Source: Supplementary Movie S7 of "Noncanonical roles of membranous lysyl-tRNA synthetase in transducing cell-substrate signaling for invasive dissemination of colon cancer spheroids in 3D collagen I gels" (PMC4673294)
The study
The authors embed spheroids of human colon cancer cells with different KRS levels in 3D collagen I gels, film them, and test what KRS and signalling linked to it do in cell behaviour and adhesion to the matrix.

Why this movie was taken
It is the control for KRS knockdown in a second colon cancer line. SW620 cells stably carrying a control shRNA (shControl), with no intended KRS knockdown, were formed into spheroids and embedded in collagen I (2 mg/ml). Transmitted-light-type greyscale images from an Olympus IX81-ZDC microscope; no fluorescent marker is described. Single view. Imaging began about 3 h after embedding. The supplement's wording on frame interval is unclear ("every minute for 30 min"; possibly every 30 min). The printed clock starts at 00:00 and ends at 001:21:30, read as days:hours:minutes (about 45.5 h); the clock format and image brightness differ between first and last frames, so continuity is unsure. Many frames are repeats. Scale bar 40 µm.

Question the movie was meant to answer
How do the spheroid and the cells at its edge behave over time in the collagen gel?

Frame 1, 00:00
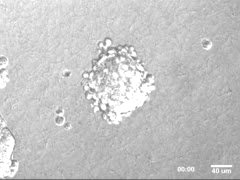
SW620 cells, a line derived from a lymph-node metastasis of colon cancer, are held together here as a spheroid inside fibrillar collagen I, so each rim cell must balance adhesion to its neighbours against adhesion to the matrix. In other work, cells leave such clusters when integrins grip collagen, actin and myosin drive protrusion and traction, and cell–cell contacts loosen. KRS normally charges tRNA with lysine, but a membrane-associated pool has been linked to laminin receptor and integrin signalling that promotes dissemination. The control shRNA should leave KRS at its usual level, so this movie shows the behaviour against which knockdown is judged.

About 3 h after embedding, the spheroid is still a compact mass roughly 130–150 µm across, too thick and refractile to resolve its interior. Its rim cells are round and bulge outward like beads, a few sitting as a small bud on one side; none has visibly elongated or extended a protrusion into the gel. They are therefore probably only loosely attached to collagen and not yet polarised. The isolated round cells nearby were probably shed during embedding rather than having migrated out, though one frame cannot prove this. Parts of other aggregates lie at the field's edge.

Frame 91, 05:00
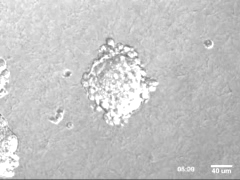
The clearest change over these 6 h comes from a shed cell rather than the spheroid: the larger of the loose pair probably divides. It stays smooth and round, about 18 µm across, until about 04:30, pushes out small blebs by 05:00, and is split into two unequal lobes by 05:30. By 06:00 a new rounded body sits beside its old partner, while the rest has an angular outline pointing away. Long rounding followed by blebbing and separation within about an hour fits mitosis and cytokinesis, in which high cortical tension rounds the cell and pressure escapes as blebs. Blebbing of an undivided cell over a hidden neighbour is possible, since SW620 cells on culture plates also bleb as they adhere (PMC3283740). The other isolated cells remain round and quiet.

The spheroid keeps almost the same size, so cohesion still outweighs escape. Its rim is not static: the round cells shift, the beaded margin becomes partly flatter and more continuous, and small clusters stand out on one flank and at the lower pole. These clusters remain attached, advancing only a few micrometres, part of which is drift. This fits local rearrangement or early outward pushing, but not yet invasion; no cell has visibly detached.

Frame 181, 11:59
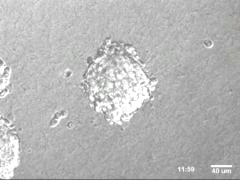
The spheroid is consolidating rather than dispersing: over these 6 h its overall span hardly changes, but the notch above the lower cluster fills and that cluster merges with the main mass. Much of the beaded flank gives way to straighter edges between the remaining clusters at the top and side. Tightening cell–cell contacts and actomyosin tension along the margin could do this, as could outward bulging of the core; a focus shift may exaggerate it. By about 11:00 a rounded, low-contrast body sits on the upper flank, perhaps an extruded or dying cell, but it stays attached and is not evidence of invasion.

The loose group supports the division reading: from 06:30 it shows three bodies in a row where there were two, with a bleb still beside the lowest one until about 07:00. That cell then becomes smooth and round for about two hours, as a daughter cell would while its cortex settles. From about 11:00 it lengthens to a point directed away from its neighbours, so probable re-adhesion and polarity come hours after division, with all three still joined. The other isolated cells remain round and in place.

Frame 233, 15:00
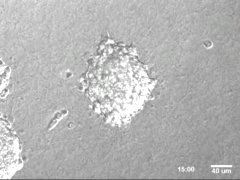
Rim cells now begin to probe the collagen while the spheroid itself stays whole. Fine spikes appear along the upper side flank by about 13:30. From about 14:00 another grows from the top cluster, reaching roughly 10–15 µm by 15:00, and the side cluster sharpens from a rounded knob to a point. Actin-driven protrusions gripping fibres through integrins would produce this, though taut collagen pulled by the rim could look similar. The response is local: other rim cells remain round, two bulge from the opposite flank late on, and the overall span barely changes, so no cell has visibly escaped.

The low-contrast body on the upper flank becomes less distinct against the margin, so it may be a rim cell reattaching rather than a dying one. Small specks around the mass are probably debris or cell fragments.

The loose group stretches into a tapered chain, its pointed end advancing several micrometres while its members stay joined. Unlike the brief angular outline during the probable division, this elongation persists for hours, suggesting stable polarity and adhesion; the other isolated cells stay round.

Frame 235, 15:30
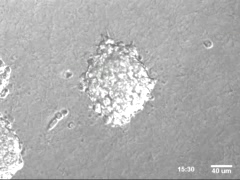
The top cluster keeps probing the collagen while the spheroid stays cohesive. Its earlier spike persists at about the same length, and a second, shorter one beside it becomes clearer. Persistence over half an hour suggests that the first is anchored to fibres rather than being a brief exploratory extension, although taut collagen strands remain possible. The pointed side cluster also holds its shape without advancing, so these cells are probably gripping the matrix without yet pulling their bodies free.

On the opposite flank, the bulging round cells lose their smooth outlines and become more irregular, which could be blebbing or early protrusion. A small dark body appears at the upper side margin; it could be a bleb, a fragment or an emerging cell. Cells on the lower flank look more separately outlined, but a slight focus change could explain this as well as loosening contacts.

The tapered chain and the isolated cells barely change, supporting the chain's stable polarity.

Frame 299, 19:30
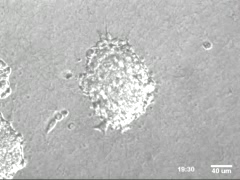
Invasive behaviour now appears at the lower pole, where rim cells go beyond fine spikes and push their bodies into the collagen. One cell or small group lengthens along the margin by about 16:00, extends a short process by 17:30–18:30, and by 19:30 has spread into a broad, angular shape with several points. A second, smaller projection forms beside it. The slow lengthening and faster late spreading suggest that integrin adhesions matured before actin-driven protrusion and actomyosin traction took hold. Both remain joined to the spheroid, so this is early invasion, not escape.

At the top, the clearly visible part of the main spike roughly doubles, from about 15 µm at 15:30 to about 30 µm by 17:30, and others fan out beside it, making cell protrusions more likely than passively taut collagen. The side cluster instead blunts, so its earlier point was not a lasting lead. Round cells still bulge from the opposite flank, though a focus shift sharpens some outlines.

The tapered chain's tip advances slightly while its members stay joined; the isolated cells remain round.

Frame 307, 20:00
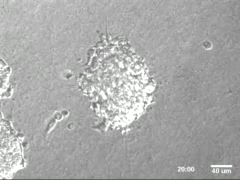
The spheroid's protrusions mostly hold what they have over this half hour, so the rim is gripping the gel rather than advancing. At the top, the main spike keeps about the same length it had by 19:00, and the fan beside it remains, one neighbour now ending in a denser tip. Anchored protrusions held by integrin contacts would behave this way, with too little time for a cell body to follow. A brief change in illumination at 19:30 makes small gains or losses unreliable.

At the lower pole, the broad angular cell stays rooted while its leading point creeps outward by only a few micrometres and its downward points shorten, so its polarity may be starting to favour one direction. The smaller projection beside it loses its angular form and becomes knobbly, suggesting retraction or blebbing rather than steady invasion.

Where the side cluster had blunted, a bulging cell shows a smooth, round outline. It may be rounding for mitosis or losing grip, but no division is visible, and the brightness change helps to reveal it.

The chain's leading cell may have extended a fine, faint process ahead of its tip. The isolated cells remain round.

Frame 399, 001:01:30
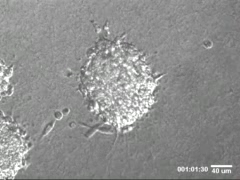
The spheroid moves from probing the gel to early invasion at several sites, while its core widens by at most a few per cent. At the lower pole, the broad angular cell narrows into a spindle by 22:00–23:00. By 25:00 two elongated bodies cross there, one with a long process and the other thick and blunt-ended. Nearby, a fine process reaches roughly 50 µm into the collagen by 25:30.

At the top, the spike tips hardly advance, but a rounded body appears at the base of one spike from about 21:00 and others along the main spike from about 24:00. Anchored protrusions may therefore have come first and actomyosin contraction then drawn cell bodies outward, though breaking spikes could bead in the same way. On the flank away from the neighbouring aggregates, the smooth round cell turns angular by 22:00 without a visible division, weakening the mitosis reading. Just beside it, probably from another cell, a pointed process about 20–25 µm long grows from about 23:00. Neighbouring aggregates also grow spikes, so the response is not unique to this spheroid.

The chain's leader advances about 10 µm while its rounded followers stay put, and only a thin tail still links them. Its traction is probably straining that cell–cell contact. No rim cell has clearly detached; most isolated cells remain round.

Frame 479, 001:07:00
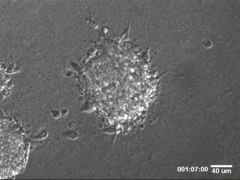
The spheroid now sheds its first clearly detached cell. By about 03:30 on day 2, the blunt-ended body at the lower pole has a gap behind it and the crossing process has gone; its neighbour stays at the rim. The freed cell then travels roughly 30 µm in 3.5 h, becoming irregular, then oval with one tapered end. Adhesion and traction on collagen have probably outweighed its cell–cell contacts, and its changing shape suggests less elongated migration once that tether is lost.

The chain's leader also breaks from its followers by about 04:30. Its front reaches a neighbouring aggregate while its body shortens and rounds, consistent with rear retraction; one follower becomes teardrop-shaped.

Rim invasion spreads: a spindle-shaped cell emerges after about 05:00 from the side flank facing the neighbouring aggregates, and a new top spike reaches about 30–40 µm. The older top spikes instead become beaded, with small refractile bodies, so fragmentation or cell death now rivals my earlier reading of cell bodies drawn outward. The core widens only slightly.

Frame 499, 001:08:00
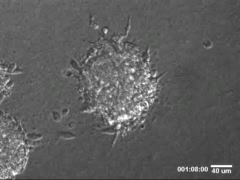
Both cells that had left their groups keep migrating, while the spheroid stays cohesive. The cell freed from the lower pole stretches from an oval into a slim spindle and advances roughly 10 µm farther from its parent, tapered end first. This corrects my earlier suggestion that losing its tether favoured less elongated migration; its rounder form was probably one phase of a protrusion–contraction cycle.

The chain's former leader, already anchored at the neighbouring aggregate, draws its rear in by about 10 µm, more in the first half hour than the second, and becomes a compact oval against that margin. Actomyosin contraction behind a gripping front would explain this; whether the cell will merge is unclear. Its teardrop-shaped follower loses its sharp point and becomes more oval, so its polarity is changing.

At the rim, the newer top spike lengthens by about 10 µm, and its separate strands consolidate into one bent, spindle-like body still rooted in the rim. The lower-pole spindle thins, consistent with continued pulling on collagen. The side-flank spindle extends slightly outward but stays attached.

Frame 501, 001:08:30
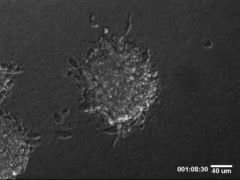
The freed lower-pole cell keeps migrating as a spindle, advancing about 5 µm farther from the spheroid in half an hour with little change in shape. Its polarity therefore seems stable for now, with the front gripping collagen while the rear releases. The chain's former leader has stopped shortening and stays against the neighbouring aggregate, so its contact is holding, though merger is still not shown.

At the top, the newer protrusion reaches about 5 µm farther and its thicker part lies farther out, joined to the rim by a narrow base. A cell body is probably being drawn outward behind an anchored tip, but it remains attached. The side-flank spindle shifts outward by only a few micrometres.

On the opposite flank, the pointed process is no longer distinct, suggesting retraction, although this frame is dimmer and its focus has probably shifted, which could also hide it. The core's span is unchanged.

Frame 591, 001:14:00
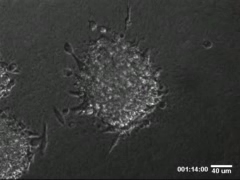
Dispersal speeds up: more rim cells pull outward, and a second cell now appears to leave the spheroid. The side-flank cell moves about 30 µm outward at a fairly steady pace, its body ahead of a thin tail roughly 40 µm long still joined to the rim. Its front is probably generating traction faster than its rear contacts release. The top cell reaches farther into the gel, and from about 10:00 a gap separates its rounded rear from the rim, although a tether too fine to see may remain.

The freed lower-pole cell reaches the cells projecting from the neighbouring aggregate by about 11:00, bends, then turns roughly 90° and stretches to about 60 µm beside them by 13:00. Contact with those cells or collagen alignment could redirect it. The chain's follower becomes a lasting spindle, so I was too quick to call its polarity brief.

New processes emerge on both flanks and the attached lower-pole spindle lengthens, while the core's span barely changes.

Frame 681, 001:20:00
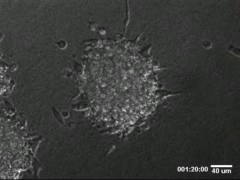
More rim cells break free, but the freed cells do not all keep migrating. The side-flank cell loses its long tail by 14:30, rounds up, and then drifts only about 10 µm outward. Its rear tether probably snapped or retracted, and the lost traction let cortical tension round it. It stays round for about five hours, long for mitosis, so weak adhesion is more likely; by 20:00 it puts out a short process pointing away from the spheroid, an early sign of renewed polarity. An oval body appears at the rim exactly as the tail vanishes, perhaps recoiled tail or a second cell following.

At the lower pole, the spindle pulls clear by about 18:00 and shortens, with its thin front still outward. At the top, a thin process again joins the cell to the rim by about 15:00, so my suggestion that it was leaving was premature; its front reaches the field's edge by 16:00.

The flank away from the aggregates extends a process to about 45 µm, while the lower side processes form a broad, fan-like shape. The earlier escaper bends in against the neighbouring aggregate's projections, and the chain's follower stays elongated but barely moves: polarity alone does not ensure migration. An elongated cell from outside enters the field by about 14:30 and advances about 15 µm toward the isolated round cell, so invasion is not confined to this spheroid.

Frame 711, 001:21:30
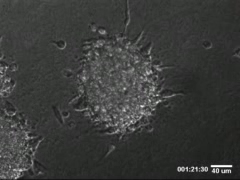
The control spheroid ends the movie still probing the gel, while its core keeps nearly the same span. On the flank away from the neighbouring aggregates, a short upper process lengthens by about 10–15 µm and the large one below by about 5–8 µm; the spike beside the top also reaches several micrometres farther. Actin-driven extension along gripped collagen probably drives this. On the side flank facing the aggregates, the fan gives way to two sharper points by 21:00, so its broad form was a passing phase.

Off that flank, the round cell that had probably lost its tail keeps its thin process, which lengthens slightly to about 10 µm, so it remains able to polarise. The oval body at the rim fades, perhaps by retraction or defocus, so a following cell is unproven.

The cell that entered from outside shows how reversible this grip is: its front gains about 10 µm by 21:00, then draws back about 15 µm within the next half hour, leaving a compact, ragged edge. Lost adhesion at the front followed by contraction would explain so quick a recoil; rounding for division or death is possible. The isolated round cell it was approaching does not respond.

The freed lower-pole spindle broadens at its rear but barely advances. Over about 45 h, then, escape is limited to a few rim cells.

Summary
The SW620 spheroid works as a cohesive mass whose rim cells balance cell–cell adhesion against grip on collagen. From 00:00 to about 13:00 cohesion dominates: the round rim cells rearrange and the beaded margin smooths, but nothing invades. Beside it, a loose cell probably divides at about 05:00–06:30, and one member of that group later elongates and migrates. From about 13:30 rim cells extend fine spikes, and by 19:30 cells at the lower pole push their bodies outward. By 25:30 elongated cells and processes up to roughly 50 µm long project from several sites. Actin protrusion, integrin adhesion and actomyosin traction probably drive this sequence, though no molecule is labelled. In other work, SW620 cells on plates are spindle-shaped, blebbing or round, and the spindle-shaped ones carry β1 integrin clusters that blebbing ones lack (PMC3283740), which fits adhesion accompanying the elongated form.

The first clear detachment comes at about 03:30 on day 2, followed by a side-flank cell by about 14:30 and a lower-pole spindle by about 18:00. These cells then migrate, turn, round up or stall. The top cell remains tethered, and its process reaches the field's edge by about 16:00. Over the whole movie the body becomes gradually larger across, by roughly 10–15% judged by eye between first and last frames; growth, loosening or focus could explain it.

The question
The movie answers this partly. The spheroid stays whole for about 45.5 h, while its edge passes from round and beaded (00:00), through spikes (15:00), to elongated invading cells (001:01:30), and then detached single cells (001:08:30) alongside many attached processes (001:21:30). Escape is real but limited to about three cells that I could follow.

This movie alone cannot show what KRS does, and KRS level is not measured here. In the movie that file order suggests is a matched knockdown, the spheroid keeps a smooth margin with only small rim bodies for a similar time. That agrees with KRS supporting protrusion, but it is a single comparison, and the two spheroids already differ at the start. Other work links membrane KRS to tumour cell migration (PMC7073917). Rates are approximate: there is one focal plane and one main spheroid, many frames repeat, and brightness changes. The images do advance evenly, one every 30 min. Defocus could hide cells leaving above or below.

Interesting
First, protrusion from the spheroid starts only at about 13 h, and neighbouring aggregates also grow spikes by 25:30. Cells may first need to remodel collagen or build adhesions. I am confident of the delay but not its cause. Test it with MMP or integrin inhibitors and collagen reflection imaging.

Second, the isolated cell far from the aggregates stays round from 00:00 to 001:21:30, while cells in the loose group elongate, hours after one of them probably divided. Cell contact, secreted factors, local matrix tension or recent division may promote polarity, or the isolated cell may be unhealthy. Confidence is low, as few cells are involved. Test it with viability and cell-cycle reporters, single cells seeded at set distances, and conditioned medium.

Third, two migrating cells, the chain's leader and the first lower-pole escaper, end up against a neighbouring aggregate, and the escaper turns sharply there. Aligned collagen, chemical attraction or chance encounter could explain this. Confidence is low to moderate. Test it by tracking many cells between paired spheroids while imaging fibres, then cutting the intervening collagen.

